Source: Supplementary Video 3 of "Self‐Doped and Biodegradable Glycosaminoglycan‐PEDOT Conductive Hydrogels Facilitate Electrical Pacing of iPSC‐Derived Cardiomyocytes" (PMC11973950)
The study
The authors make injectable hydrogels from sulfated sugar polymers carrying side chains of the conductive polymer PEDOT, and compare them with hydrogels lacking PEDOT as a support for human cardiomyocytes.

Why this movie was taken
It is one of a set of recordings with and without electrical stimulation, on different hydrogels and with two electrode layouts. Here, cardiomyocytes derived from human iPSCs (WTC-11 line) were seeded as a monolayer on a heparin-PEDOT hydrogel (HepK-PEDOT) in a small PDMS well. Vertical layout: one platinum electrode in the gel, the other in the liquid above. Stimulation: 1 Hz, 20 ms pulses, 4 V. Cells were in Tyrode buffer at 37 °C. Green is the calcium reporter GCaMP, brighter when calcium rises; widefield fluorescence, single panel. The methods give 60 s recordings; the frame interval and scale are not stated, and there is no clock or scale bar.

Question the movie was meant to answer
How does calcium signal behave over time and across the field in these cells during electrical stimulation?

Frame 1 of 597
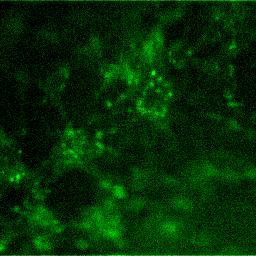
Human iPSC-derived cardiomyocytes are growing here as a monolayer on conductive heparin-PEDOT gel. In such cells, depolarisation opens L-type calcium channels, the entering calcium triggers further release from the sarcoplasmic reticulum through ryanodine receptors, and the rise drives contraction. SERCA and the sodium-calcium exchanger then clear the cytosol. Gap junctions pass excitation between neighbours, so a well-coupled sheet fires almost together, often spontaneously. The 1 Hz pulses between gel and bath test whether the cells follow the pacing and whether all of them join in. If the 597 frames span the stated 60 s, each stimulus cycle covers about ten frames.

The cells are probably between calcium transients now, because GCaMP is weak throughout and no cell or region stands out as firing, though one frame cannot establish a baseline. The reporter is patchy: hazy cell bodies lie among dark gaps, which could be cell-free gel, poorly expressing cells or cells out of focus. One cell above the centre carries a ring of bright puncta around a dim middle, perhaps the nucleus. Those puncta may be reporter in lysosomes or aggregates, or autofluorescent granules, rather than local calcium release; if so, they should stay bright while the cytosol around them rises and falls.

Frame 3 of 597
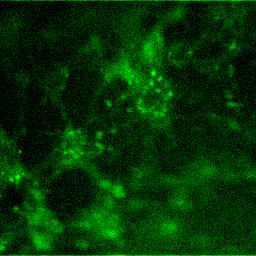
A calcium transient is probably starting. Diffuse GCaMP signal hardly changes, or dips slightly, from frame 1 to frame 2, then rises by frame 3 in the cells bordering the ring of puncta, the granular cell below them and the cells around the large dark gap. Separated cells brightening within the same frame suggests that a shared trigger or fast gap-junction conduction opened their L-type channels nearly together, with ryanodine-receptor release filling the cytosol. At roughly 0.1 s per frame, if the recording lasts 60 s, any travelling wave could be missed. No pulse is marked, so a spontaneous beat is equally possible.

The rise is modest and uneven: the hazy cells on the far side of the sheet change little, perhaps from weak expression, poor focus or later activation. The ring's puncta barely brighten while neighbouring cytosol does, which supports trapped reporter or autofluorescent granules. The large gap stays dark as its borders brighten, so it probably lacks responding, reporter-bearing cytoplasm.

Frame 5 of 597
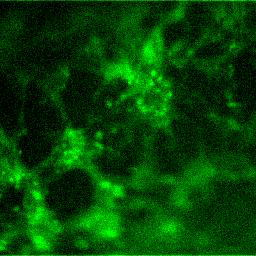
The calcium transient is now well developed and has recruited much of the sheet. GCaMP rises further through frame 4 and stays high or climbs slightly by frame 5 in the cells around the large gap, the granular cell and the cells beside the ring of puncta. If frames are about 0.1 s apart, this rise lasts roughly 0.3 s, which would fit GCaMP's binding delay plus the slow release known in immature iPSC-cardiomyocytes, where a missing T-tubule network leaves calcium to spread inward from the membrane (PMC5808345).

The hazy cells on the far side brighten nearly in step. They are already at almost 90% of their own peak by frame 5, as are the granular cell and one side of the gap, so they do not fire late; their change looks small because their whole swing is small, probably from weak expression or poor focus. Cytosol among the puncta also fills with signal, so the puncta stand out less: the ring cell takes part, while its granules respond little. Puncta on the rim opposite the ring's brightest punctum shift toward its middle by about 4% of the ring's width while the brightest one stays put, which is probably early contraction.

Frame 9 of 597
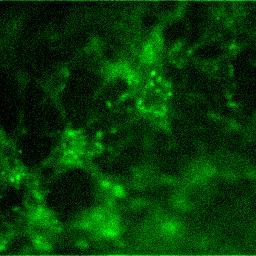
The cells have passed the peak of this calcium transient and are now clearing their cytosol. GCaMP stays high through about frames 6 and 7, slips slightly by frame 8, then falls clearly by frame 9 in the cells around the large gap, the granular cell and the cells beside the ring of puncta. SERCA and the sodium-calcium exchanger are probably now outpacing calcium entry and release, though slow calcium unbinding from GCaMP can make the plateau and decay look longer than the true change.

Separated cells begin dimming within about a frame of each other, consistent with coupled or commonly triggered excitation, but a single transient still cannot show capture by the pacing. The ring's puncta stand out again as the cytosol between them fades. This argues against a simple drop in illumination and strengthens the trapped-reporter or autofluorescence reading. The puncta that moved inward during the rise stay displaced through about frame 8 and are already part-way back by frame 9, as expected if the cell holds its contraction while calcium is high and relaxes as it is cleared.

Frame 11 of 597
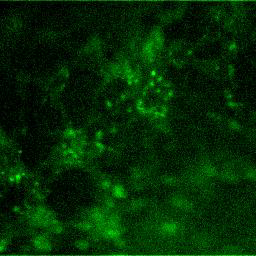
The cells keep lowering their cytosolic calcium and are nearing the resting level that lets them relax and recover for the next beat. GCaMP falls through frame 10 and again by frame 11 in the cells bordering the large gap, the granular cell, the cells beside the ring of puncta and the hazy far side, with no region clearly lagging. Such a shared decline suggests that SERCA and sodium-calcium exchange are clearing calcium across the sheet on a similar schedule, although GCaMP's own unbinding probably also shapes the decay.

As its diffuse signal drains, the granular cell shows separate puncta, and a cluster in the cell at the far side of the gap also persists. Calcium-insensitive granules are therefore probably common here, not peculiar to the ring cell.

The rise began around frame 3, so if frames are about 0.1 s apart, cells captured at 1 Hz should fire again near frame 13.

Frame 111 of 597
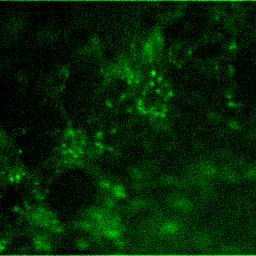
The cardiomyocytes have kept a regular rhythm, and the sheet is again clearing calcium at almost the same point in its cycle as 100 frames earlier. In the latest beat GCaMP is lowest around frame 102, begins rising at 103, peaks near 105 to 107 and drains by 111. Every interval since frame 3 has lasted ten frames, with no beat missed or added. If frames are about 0.1 s apart, that matches 1 Hz. In the companion recording of this field without stimulation, beats come about 29 frames apart and vary by a frame or so, which makes electrical capture much likelier than the spontaneous beat I called equally possible.

The cells around the gap, the granular cell, the cells beside the ring of puncta and the hazy far side all still take part. At the peak, thin processes joining the granular cell to its neighbours also fill with signal; these could carry gap-junction current. The puncta return to the same place, as expected of stable granules.

The signal between beats has dropped by about 16%, in dark areas too, while the rise per beat is unchanged. That is probably bleaching of background light, since the unstimulated recording also fades. Each transient also ends slightly sooner.

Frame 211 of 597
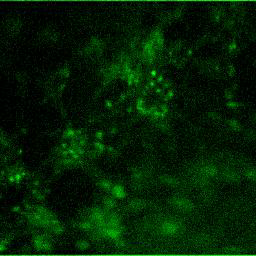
The cardiomyocytes are holding the same rhythm and still release and clear calcium strongly with each beat. GCaMP is lowest at frame 202, rises clearly at 203, peaks around 205 to 206 and drains by 211. All ten beats since frame 103 arrive ten frames apart, so none was dropped, as expected if each pulse triggers an action potential.

The rise takes about three frames and the decline longer, which fits release outrunning SERCA and exchanger clearance, with GCaMP unbinding adding to the tail. The same groups of cells take part, and cytoplasmic bridges from the granular cell again fill around the gap, so the paths for possible electrical coupling persist.

Diffuse signal at frame 211 is about a tenth lower than at 111. The onset has not moved and the rise per beat is unchanged, so neither a phase shift nor weakening release explains this. Most of it is the continuing loss of background light, probably bleaching. The transient is also a little briefer, about 5.3 frames at half height against 5.9 in the first beat, so the cells may be clearing calcium sooner as they adapt to the rate.

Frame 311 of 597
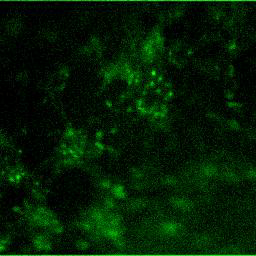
The cardiomyocytes have settled into a stable cycle in which each beat releases a similar amount of calcium. GCaMP is lowest at frame 302, rises by 303 around the gap, beside the ring of puncta and on the hazy far side, peaks near 305 to 306 and drains by 311. Onset keeps its phase and no beat is missing since frame 203, which strengthens the case for pacing. The half-rise differs by only about a third of a frame between regions and in no consistent direction, so a pacemaker site or conduction path remains unresolved.

Diffuse signal at 311 is about a tenth below that at 211, and the troughs and peaks have dropped together, so slow bleaching, mostly of background, continues without phase drift. The unchanged rise per beat suggests that SERCA refills the store while the exchanger balances calcium entry, without obvious overload. GCaMP still falls between 301 and 302, just before the next rise, so clearance or reporter unbinding takes up most of the cycle. This last fall is smaller than in early beats, so the cells now come nearer to full rest.

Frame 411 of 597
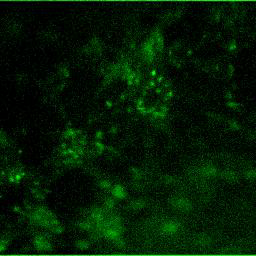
The cardiomyocytes are still driving a full calcium cycle at the same rhythm. GCaMP is lowest at frame 402, rises by 403 on every side of the large gap and beside the ring of puncta, peaks around 405 to 406 and has largely drained by 411. Onset has stayed at the same point of every ten-frame cycle for 400 frames. Such constancy favours an external clock over free-running automaticity, which in this field without stimulation is nearly three times slower, though only a stimulus marker or a change of rate during the recording would prove capture directly.

Diffuse signal at 411 is slightly weaker than at 311, while the puncta keep their contrast. Troughs and peaks have both slipped by a few per cent with the rise per beat intact, so bleaching of background is the main cause; slightly faster clearance adds to it, because the transient has narrowed to about 5.1 frames at half height. The strong peak gives no sign of store depletion. Thin processes linking the granular cell to its neighbours fill and empty with the cell bodies, so the suspected conduction routes probably persist, but the signal cannot show current flow.

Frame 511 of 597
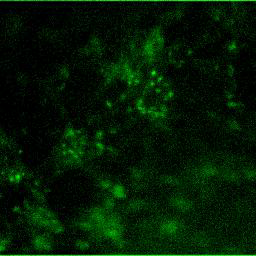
The cardiomyocytes have kept the same calcium cycle for fifty beat intervals, with no sign of rundown. GCaMP is lowest at frame 502, rises by 503 around the large gap and beside the ring of puncta, stays high from 505 to 507 and drains by 511. The same cells and thin processes fill and empty, so the responding network has neither visibly grown nor lost members.

Onset has not measurably shifted since frame 3. If frames are exactly 0.1 s apart, the mean rate is within about 0.2% of 1 Hz, which makes pacing the likeliest clock. Successive beats are also equal in size, with no alternation of strong and weak ones, so the store refills fully enough from one beat to the next at this rate.

Diffuse signal is slightly weaker than at 411, especially beside the gap. The slow loss of background light explains this better than failing release, because the rise per beat is as large as at the start; the fading is itself levelling off, as bleaching would.

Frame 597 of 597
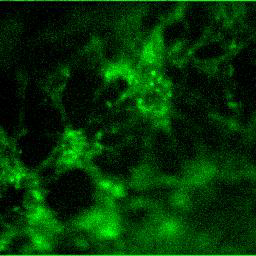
The cardiomyocytes end the recording near the top of another calcium transient, so the brighter sheet than at frame 511 reflects beat phase, not a lasting calcium rise. GCaMP drains from 587 to its minimum near 592, rises by 593, peaks around 595 to 596 and only begins to slip by 597. Onset at 593 lies 590 frames after the first, and all 59 intervals between lasted ten frames.

Frames 587 and 597 catch successive beats at the same phase with similar strength around the gap, in the granular cell and beside the ring of puncta, as throughout the recording. Release and clearance are therefore probably still balanced. Light between beats has fallen by about 44% since the start and the peak by about 24%, yet the rise per beat is unchanged, so bleaching, mainly of background, is substantial while release is not failing. The last transients are about 15% narrower than the first, and the ring's puncta still shift inward with each one, so the cells probably go on contracting.

Cell bodies and thin processes fill together around persistent dark spaces, suggesting a connected, uneven network. Pacing remains the likeliest clock, but these frames alone cannot show that PEDOT improves capture.

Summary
Human iPSC-cardiomyocytes on heparin-PEDOT gel released and cleared calcium in a regular, nearly simultaneous rhythm throughout. In such cells, depolarisation opens L-type channels, ryanodine receptors amplify the entry, and SERCA and the sodium-calcium exchanger restore low calcium. In the first beat GCaMP rose from frame 3, stayed high through about frames 5 to 7 and drained by frames 9 to 11. If 597 frames span 60 s, this is a rise of about 0.3 s and a longer decline.

The sheet fired 60 transients, from frame 3 to frame 593, every one ten frames after the last, with no dropped beat and no strong-weak alternation. The rise per beat stayed constant, so the cells probably kept their calcium stores refilled. Light between beats fell by about 44% and peaks by about 24%, even in dark areas; the unstimulated recording of this field fades too, so this is probably bleaching, mainly of background, rather than falling resting calcium. Transients narrowed from about 5.9 to 5.0 frames at half height. Frame 597 ends near a peak.

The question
The movie answers this clearly for rhythm and for the extent of the response, and partly for spread and cause. Calcium rises once every ten frames, 1 Hz on the assumed timing. Separated cells reach half-rise within about a third of a frame of each other, in no consistent direction, so a fast wave would be missed. Amplitude is uneven, strongest around the gap and beside the ring of puncta (frames 411 and 597 contrast low and high calcium). Without stimulation, this field beats only about every 29 frames, slightly irregularly, so one-to-one capture by the pulses is very likely, although no stimulus marker proves it here. Any PEDOT benefit cannot be judged: cells on the gel without PEDOT also keep a regular beat that fits 1 Hz under vertical stimulation, at 6 V instead of 4 V, but one recording of each gives no capture threshold.

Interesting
Puncta persist when cytosolic calcium is low (frames 111 and 411), and their contrast hardly changes on average. They are probably lysosomal reporter, aggregates or autofluorescent granules (fairly confident). LysoTracker and reporter-free cells would separate these.

Puncta on one side of the ring shift toward its middle by about 4% of its width in every beat, hold there while calcium is high and return as it falls, while the ring's brightest punctum stays put (compare frames 592 and 597). This is probably contraction, so the gel permits beating (fairly confident); passive pulling by neighbours could move the ring cell. Blebbistatin, which blocks myosin, with a calcium-insensitive marker would test this.

Stimulated transients are much shorter than unstimulated ones in this field (about 9 frames at half height), and they go on shortening while onset and amplitude hold. GCaMP still falls until just before each new rise (frames 301 to 302), but that last fall shrinks from about 8% to 3% of the swing, so rest becomes more complete. The cells may be adapting to the faster rate by shortening the action potential or speeding SERCA (confident in the pattern, low in the cause). Such shortening is not universal: one iPSC line shortened its action potential between 1 and 2 Hz only after about 90 days (PMC9676373). Reporter unbinding is a weaker explanation if this is GCaMP6f, which releases calcium with a half-time near 63 ms at 37 °C (PMC5138832), and it would not change during the minute. Voltage imaging with stepped pacing, and caffeine to test SERCA and exchanger clearance, would distinguish these.

